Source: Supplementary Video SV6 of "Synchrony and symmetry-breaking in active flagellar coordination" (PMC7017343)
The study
The author films unicellular algae with 2, 4, 8 or 16 flagella at high speed, both swimming freely and held on micropipettes, and studies how the several flagella of one cell are coordinated.

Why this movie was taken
It belongs to the experiments on pipette-held cells, which allow longer imaging than free swimmers and let the cell be touched. It shows one cell of the marine quadriflagellate Pyramimonas parkeae and a micropipette used to capture it. The four flagella are in a cruciate (cross-like) arrangement; in the captured cell two lie in the focal plane and two are oriented across it, so not all may be equally visible. Single panel, greyscale; no fluorescent marker or genetic modification is mentioned. A clock in milliseconds is printed at top left, from 0 to 663 ms in the usable frames. The black bar at top right is a scale bar; its length is not given in the text available.

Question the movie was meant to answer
What does each visible flagellum do before, during and after the cell's contact with the pipette, and how are the flagella timed relative to one another?

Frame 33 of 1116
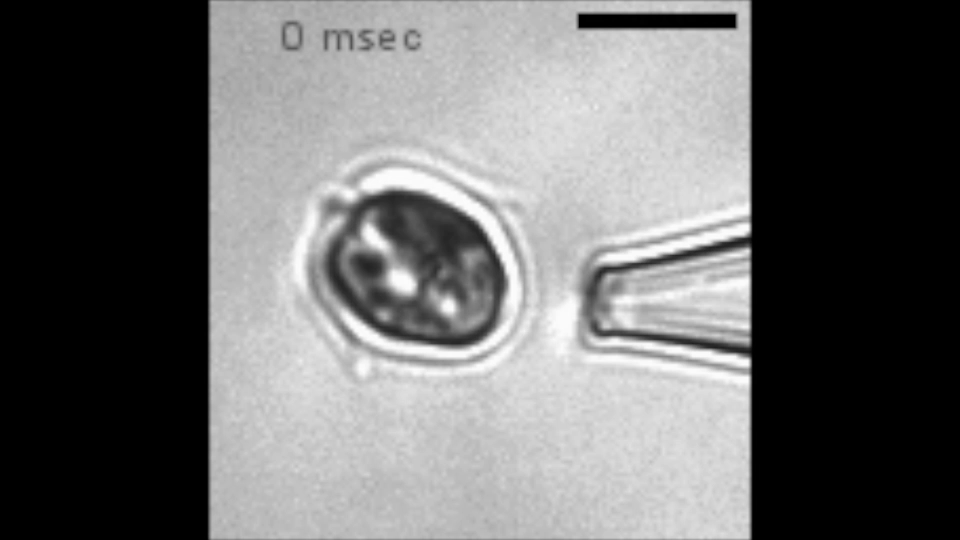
The cell is free of the pipette, and its flagella are probably folded back against the body rather than extended in a stroke. Pyramimonas parkeae is a wall-less, scale-covered green alga with one large chloroplast, which probably accounts for much of the dark interior here. Its four flagella arise from basal bodies in an anterior pit, linked by contractile fibres. In other recordings of free-swimming cells, opposite flagella beat as synchronous breaststroke pairs and the two pairs alternate, a trot-like gait. Such timing is thought to depend on coupling through the basal apparatus inside the cell, not only on water flow. Flagellates like this can also hold their flagella still, or change waveform abruptly when touched, typically through calcium entry in better-studied algae.

The experiment asks whether pipette contact changes which flagella are active, and whether they switch together or separately.

At 0 ms a clear gap separates the cell from the pipette tip. A small projection at the upper-left end may mark the flagellar base. Thin contours run from there along both flanks, one toward a bright spot at the lower left, as expected for flagella lying along the body, though the bright halo hides their course. I cannot count all four, and one frame cannot establish that they are motionless.

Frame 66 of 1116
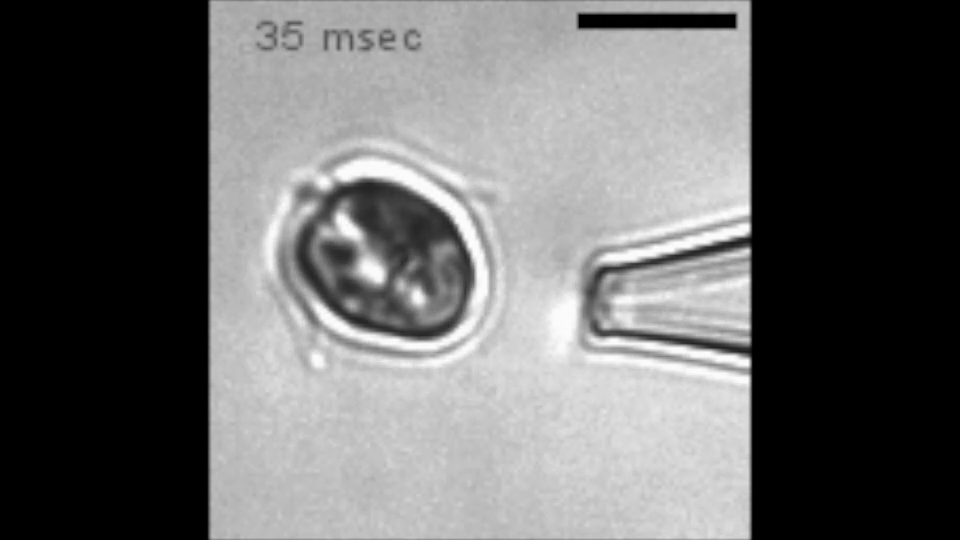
The cell is still not swimming with a visible beat. Its flagella stay folded along the body in almost the same curve for 35 ms, and quadriflagellate algae typically beat at tens of cycles per second, so active strokes should have shown a clear change of shape. This supports a resting state before contact.

The cell nevertheless moves steadily away from the pipette, flagellar end roughly leading, with little rotation. At this size a cell cannot coast, so something must be carrying it: probably flow from the pipette or movement of the surrounding medium, though hidden flagella cannot be excluded.

The two visible flagellar ends, one on each flank, gradually splay slightly away from the body. Their gradual, similar opening could be passive bending in the flow or a small change in resting posture; it does not look like a power stroke. Contact has not yet occurred, so touch cannot explain it.

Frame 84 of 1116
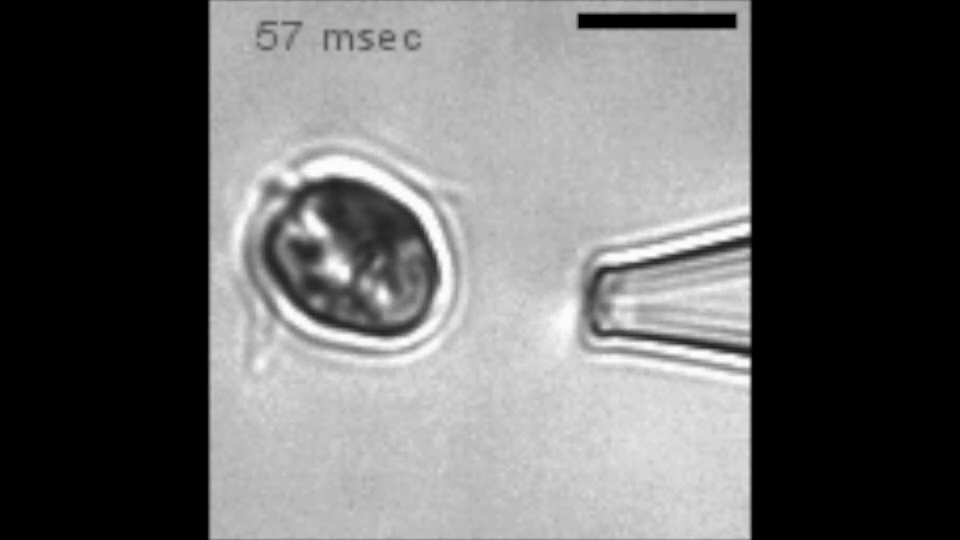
The flagella on the two flanks now behave differently: the one on the lower flank lifts its distal part away from the body, while the visible end on the opposite flank hardly shifts relative to the cell. The lifting is slow until about 47 ms and faster from then to about 56 ms. This weakens my earlier reading of a similar, passive opening on both sides, although uneven flow could still bend one flagellum more.

Dynein motors could be starting to bend this axoneme locally, but there is no complete stroke, so I would not call it beating yet. By 57 ms two faint strands run beside the lower flank, perhaps two flagella separating, or one flagellum blurred as its tip leaves focus.

The body's travel away from the pipette nearly doubles in speed at about 35 ms, from roughly 5 to 9 body lengths per second, without clear rotation. This precedes the faster lifting, so that movement cannot have started it; a stronger flow that carries the cell and also bends the flagellum is the simpler reading. With no contact, any activation here is not a touch response, though flow could be a stimulus.

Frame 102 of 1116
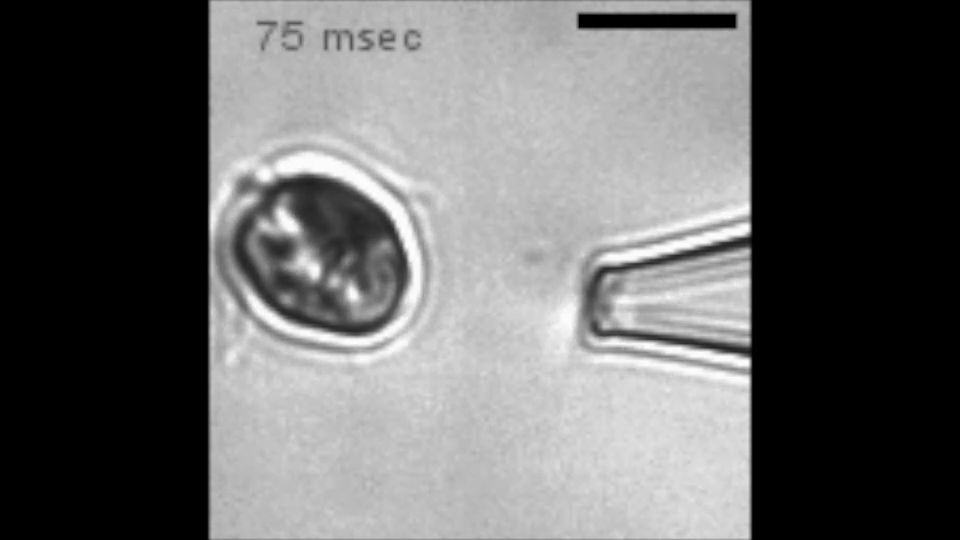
The cell holds its flagella still again: the lifting seen just before 57 ms stops without becoming a beat. Relative to the body, the lower-flank flagellum stays splayed, its tip barely moving for 18 ms. That makes it unlikely that this was the start of a power stroke. It was probably a small shift in resting posture, or bending by flow, so my suggestion of dynein activation is weakened. The end on the opposite flank appears to curl slightly toward the body by 75 ms, but it is too faint to call active bending.

The cell still advances with its flagellar end roughly leading, by about a sixth of a body length, without clear rotation. A particle near the pipette mouth hardly moves away with it after 66 ms, which weakens simple outward flow as the explanation, unless the particle lies at another depth. Flagella beating across the focal plane could be driving the cell, but the spot at the flagellar base keeps its form, no strand reaches forward from it, and the advance shows no beat-like pulsing, so this is a weak alternative. The cell remains untouched.

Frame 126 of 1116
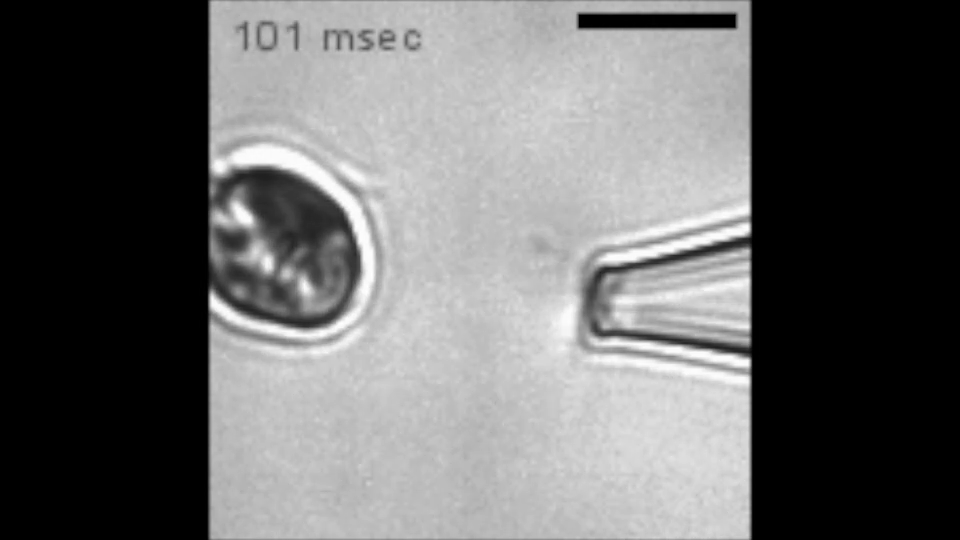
The cell still carries its visible flagella in a resting posture, and nothing resembling a stroke appears before part of its flagellar apparatus is lost from view. The lower-flank flagellum leaves the field by about 88 ms and the flagellar base is at its edge by 101 ms, so stillness can now be judged only for the flagellum trailing along the upper flank. That one stands slightly clearer of the body from about 88 ms and keeps nearly the same line afterwards, a small change in bending or focus rather than the inward curl I suspected at 75 ms.

The body advances about a quarter of its length and begins to slow, from roughly 11 to 9 body lengths per second, without clear rotation or back-and-forth surging. Such smooth travel fits passive transport, and the slowing suggests that whatever carries the cell is weakening. Yet the particle near the pipette does not follow and even shifts slightly the other way. Simple outward flow is therefore less convincing, leaving local flow at another depth or, less likely, propulsion by unseen flagella. The cell is still untouched.

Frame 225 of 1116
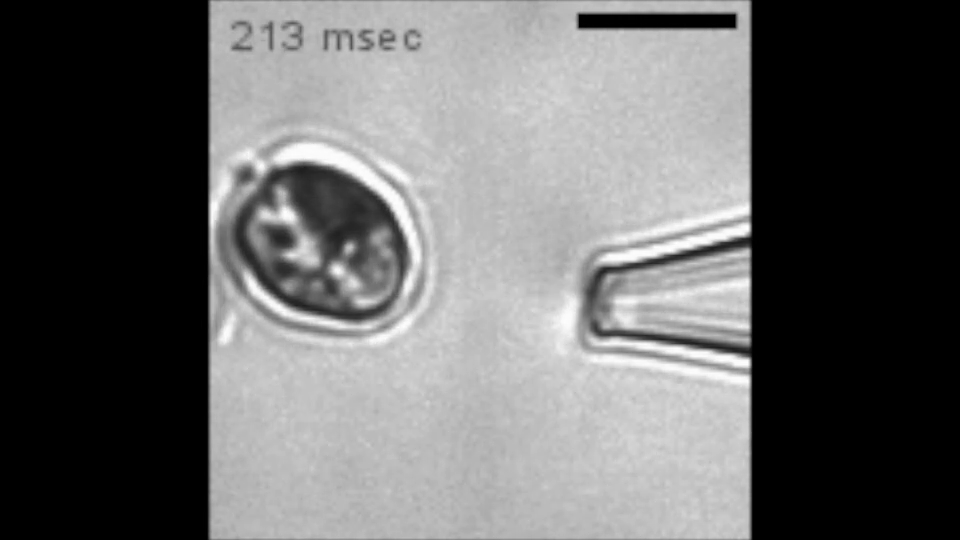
The cell is now being drawn toward the pipette, probably by suction, while its visible flagella remain at rest. Its outward travel slows, stops near 157 ms and smoothly reverses; it then accelerates, covering nearly a third of a body length between 195 and 213 ms. The cell approaches with its non-flagellar end first and hardly turns, so this is not a swimmer steering around.

The particle by the pipette mouth also moves toward the opening after 157 ms and is gone by 195 ms, as inward flow would predict. This weakens my suggestion of unseen flagella propelling the cell, and makes flow the likelier driver of the reversal, though the earlier outward travel is less certain.

The upper-flank flagellum keeps its line through the reversal, and the lower-flank one reappears still splayed by 213 ms. Any mechanical stimulus from the flow has therefore not triggered visible beating so far. The cell remains untouched.

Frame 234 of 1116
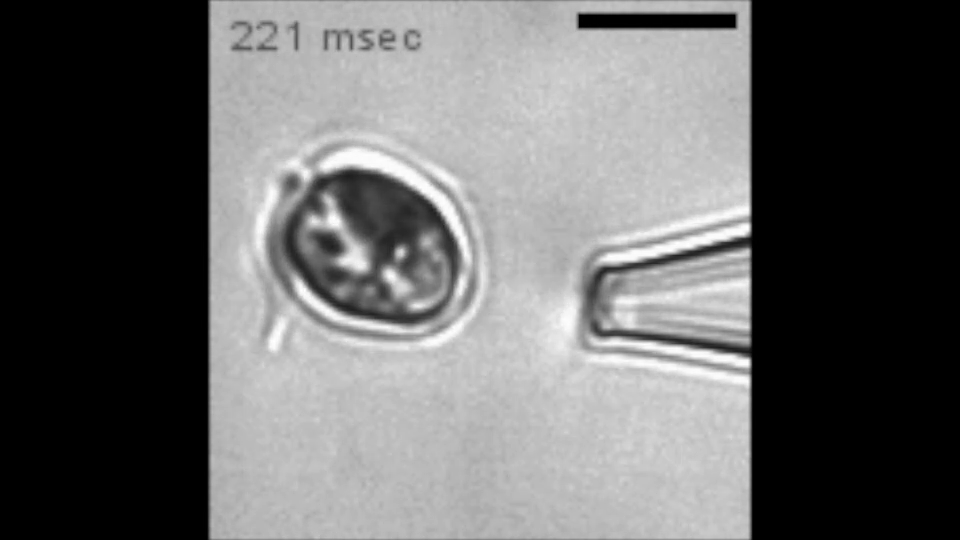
The cell is drawn faster toward the pipette while the flagella it shows stay at rest. It covers more than a quarter of its length in 8 ms, roughly twice its average speed since 195 ms, and leads with the non-flagellar end without turning. Steady travel with no stroke-like surging fits suction, whose flow strengthens near the opening.

The lower-flank flagellum is back in view along most of its course, running from the anterior projection around the flank to its splayed tip, and its curve hardly changes. This supports the projection as the flagellar base. Because the fluid carries body and flagella together, the axonemes probably feel only differences in flow speed, not the full speed, which may explain why they neither bend nor stream. The upper-flank flagellum lies closer to the outline or is slipping from focus, too subtle to call movement.

A clear gap remains, so faster flow without contact has still not triggered visible beating.

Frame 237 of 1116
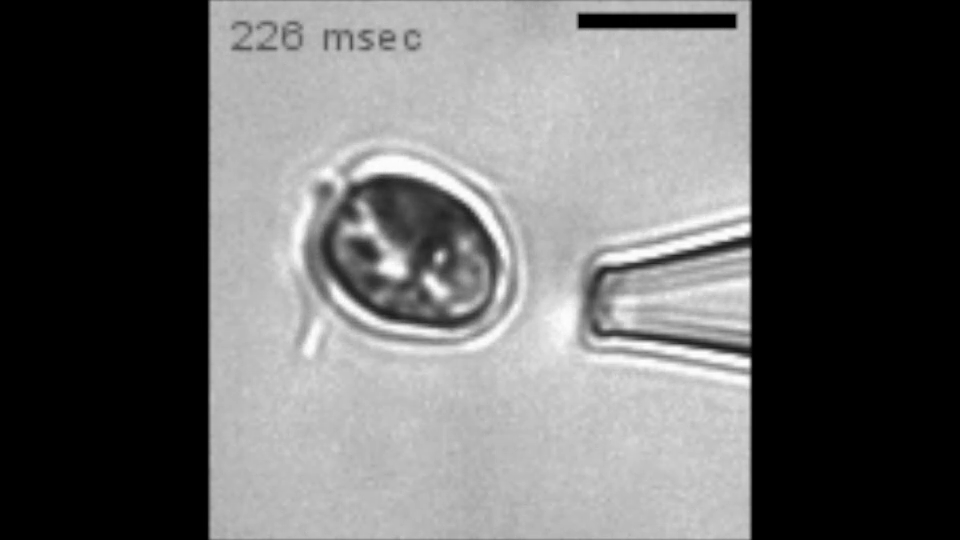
The cell is still being pulled toward the pipette with its flagella at rest. It covers about a fifth of its body length in roughly 5 ms, about half again as fast as over the previous interval, and the second half of that movement looks a little quicker than the first. Such a gain as the gap closes is what suction converging on the opening should produce, and the cell again leads with its non-flagellar end without turning.

The lower-flank flagellum moves with the anterior projection and the body almost as one unit, keeping its curve and splayed tip. Its axoneme therefore shows neither an active stroke nor obvious bending by the flow. Five milliseconds covers only part of a beat at tens of cycles per second, but an active axoneme should still have changed shape. The flagella crossing the focal plane cannot be judged.

About half a body length still separates the cell from the tip, so this remains the pre-contact state.

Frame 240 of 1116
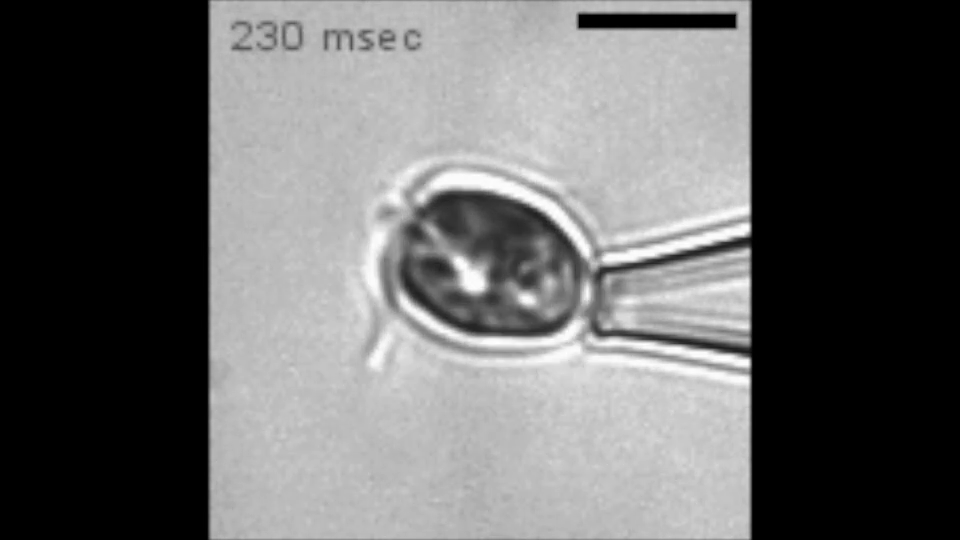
The cell has now been captured: its non-flagellar end meets the pipette mouth by 230 ms, while its visible flagella are still at rest. It covers roughly an eighth of a body length in the first 2 ms and more than twice that in the next 2 ms, the steepest acceleration so far, as expected when the cell enters the strongest suction close to the opening.

The body looks slightly longer toward the pipette and narrower across, and its internal bright structures shift. A wall-less cell probably deforms a little under suction, although a small roll could look similar.

The lower-flank flagellum keeps its curve and splayed tip, so neither the strong flow nor the first contact has yet produced a stroke. Contact began less than about 2 ms ago, which may be too soon for calcium entry and a motor response. The pre-contact state ends here, and any change in flagellar activity can now be timed from this moment.

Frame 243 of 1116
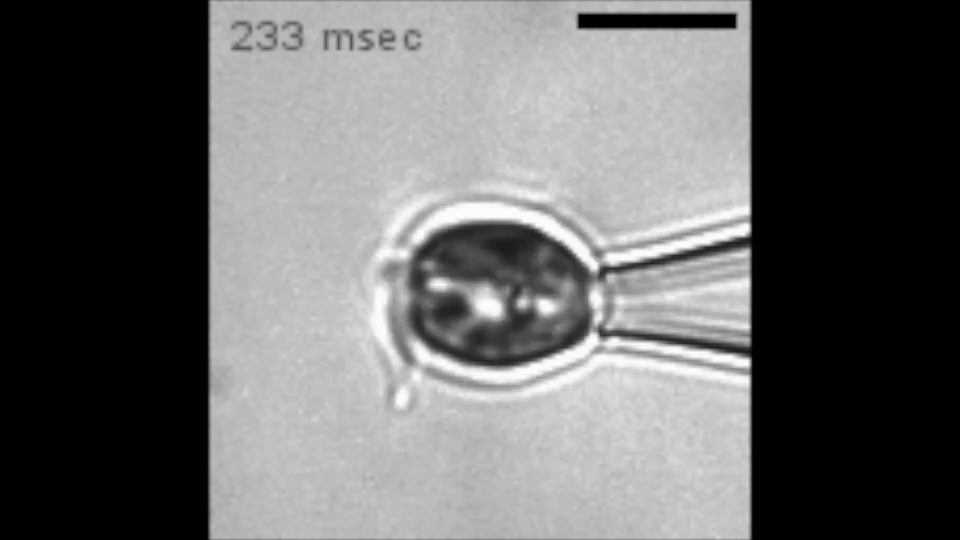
The pipette now holds the cell firmly: suction seats its non-flagellar end across the mouth and swings the body into line with the pipette. The flagellar end pivots through roughly 15° in 3 ms while the rear stays near the opening, as expected when an off-centre cell is pulled into the middle of the flow. A fringe still separated much of the rear from the mouth at 230 ms, so my "captured" was early; secure contact is better placed between 230 and 233 ms.

The bright internal structures also rearrange, probably because the body rolls slightly, and the outline looks rounder, so the lengthening I suggested was probably partly an effect of orientation.

The lower-flank flagellum swings with the body and keeps its proximal curve. Its tip looks shorter, probably tilted out of focus by the roll, though slight bending is possible. A faint strand outside the opposite flank may be another flagellum. Neither shows a stroke, so contact has not yet visibly triggered beating.

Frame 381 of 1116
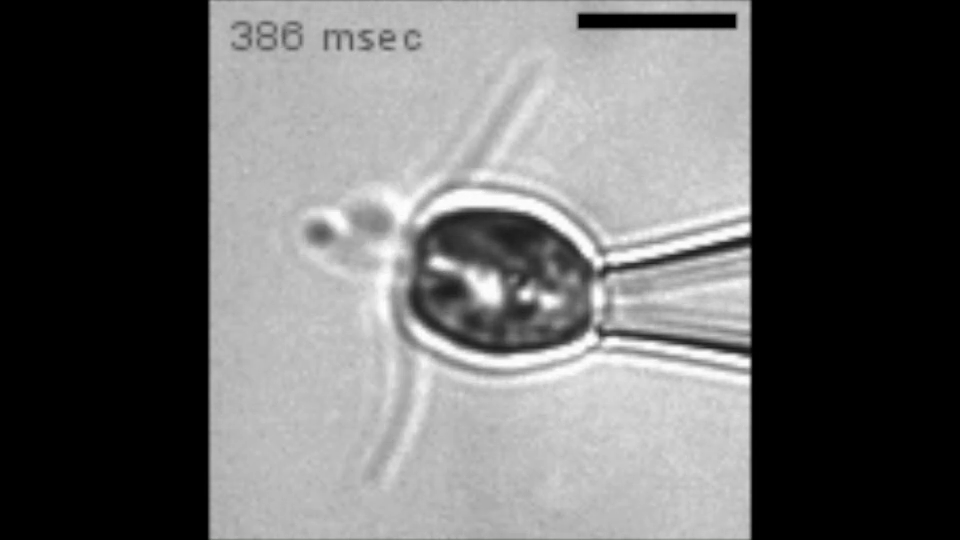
The cell switches its flagella on one after another within milliseconds of secure contact at 233 ms. The lower-flank flagellum is first: its tip draws in by 237 ms, it bends clearly by 239 ms and sweeps out by 244 ms. At least one crossing flagellum joins at 239–241 ms, its tip advancing from the base. The upper-flank flagellum still lies along the body at 241 ms and uncurls by 246 ms. So short a delay makes contact a plausible trigger, probably through calcium entry and dynein activation, although suction, the abrupt stop or coincidence could explain one event. In a related octoflagellate, touching one flagellum can set off a whole-cell response (PMC7616082).

The flagella do not share a rhythm at first. The lower one curls at about 241, 257, 270 and 284 ms, the upper at about 246, 266 and 284 ms, and crossing strands reach forward about every 11 ms. From 284 ms the in-plane pair strokes as mirror images at about 63 Hz, with the crossing pair reaching forward in the opposite half of the cycle, a trot. Coupling, probably through the basal apparatus, thus aligns the flagella over three or four beats instead of imposing order at onset.

A particle drifting rearward past the cell fits forward-swimming strokes, though suction may contribute.

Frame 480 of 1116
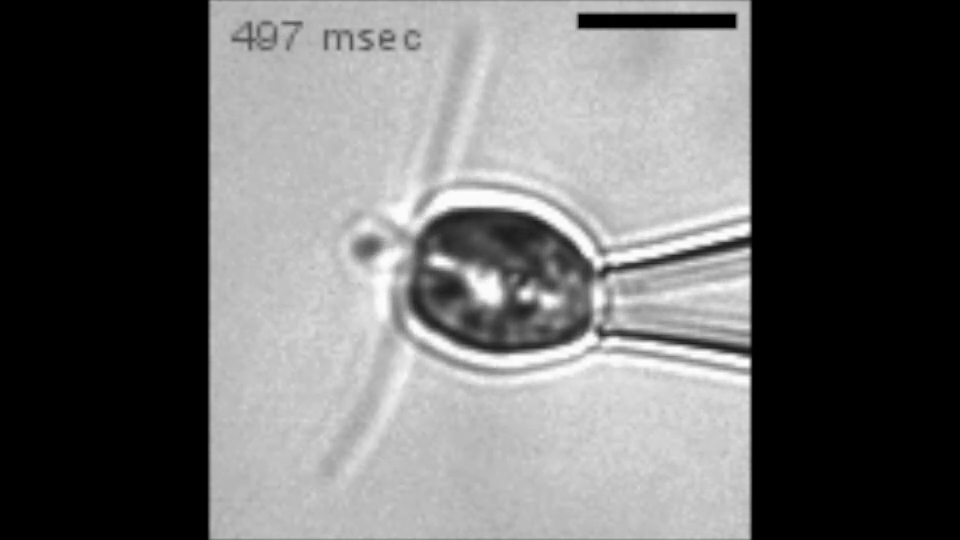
The held cell beats in a stable trot, completing about seven cycles between 386 and 497 ms at roughly 63 Hz. In each cycle of about 16 ms the two in-plane flagella curl at the anterior, unroll to the sides, sweep back toward the pipette and fold along the flanks. The crossing pair does the same half a cycle later: while the laterals sweep back, its flagella bend forward from the base, and by the time the laterals are folded they reach far ahead of the cell, before swinging out along the viewing axis and leaving only spots at the base. The forward strands belong to this crossing pair.

The in-plane partners stay within a small fraction of a cycle of each other, although the upper-flank flagellum is sometimes uncurled further than its partner, as at 477 ms, so their waveforms are not identical. The alternation of the pairs is just as steady, with no slip or missed stroke over these beats. Coupling between basal bodies probably sets this order, since flow alone would tend to affect all four neighbours alike, but the movie does not separate the two.

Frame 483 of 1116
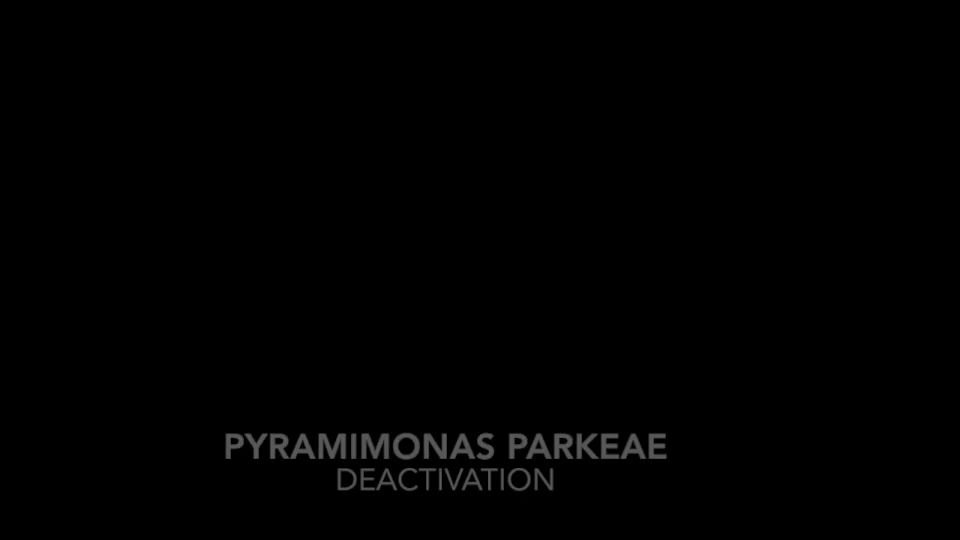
The cell is not visible here: a title card reading "deactivation" replaces it, so nothing can be said about its flagella over this interval. The held cell was last seen at 497 ms still active, with the in-plane pair swept out and a crossing flagellum probably seen end-on ahead of the base. This sequence therefore shows beating start but never stop.

The title indicates that the author treats stopping as a separate event, which fits a cell that switches between rest and beating. It neither confirms contact as the trigger nor shows what ends the beat. Stopping could come from dynein being switched off as calcium or another signal changes, but that is a guess.

What follows may be another cell or a later recording, so its times should not be joined to these without evidence. The useful test is whether the flagella stop together, in pairs or singly, and at what stroke phase.

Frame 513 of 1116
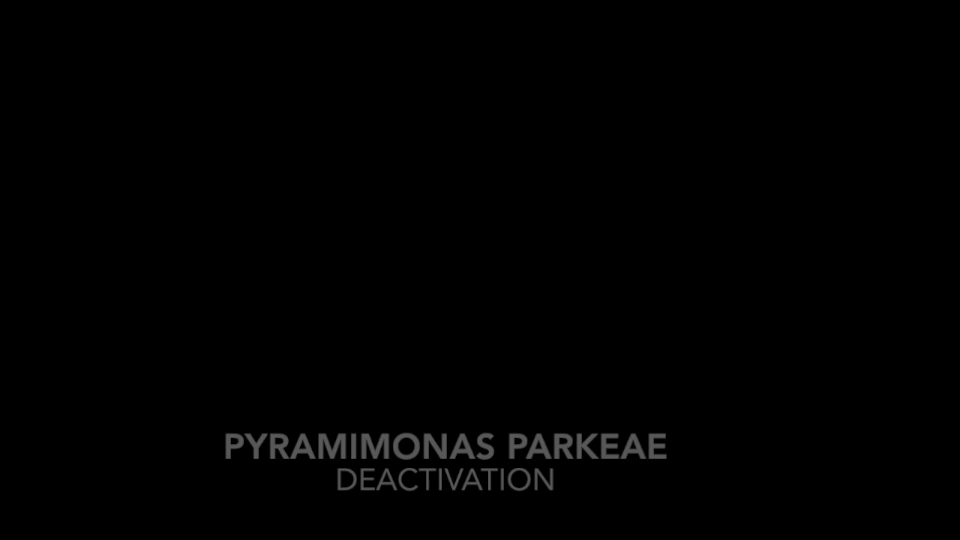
The cell remains out of view behind the "deactivation" title, so this interval shows nothing about its flagella, and no biological time can be read from it. The beating last seen at 497 ms is neither continued nor ended here, and how long the held cell stayed active is unknown.

The title gives the author's name for the next event, not evidence of how it happens. When a cell returns, its starting state will matter: if it is already held and beating, the stop can be judged against a steady rhythm, and continued contact alone would not be enough to keep the flagella active. If it is released or freshly caught, a change in suction or touch would have to be considered as the cause.

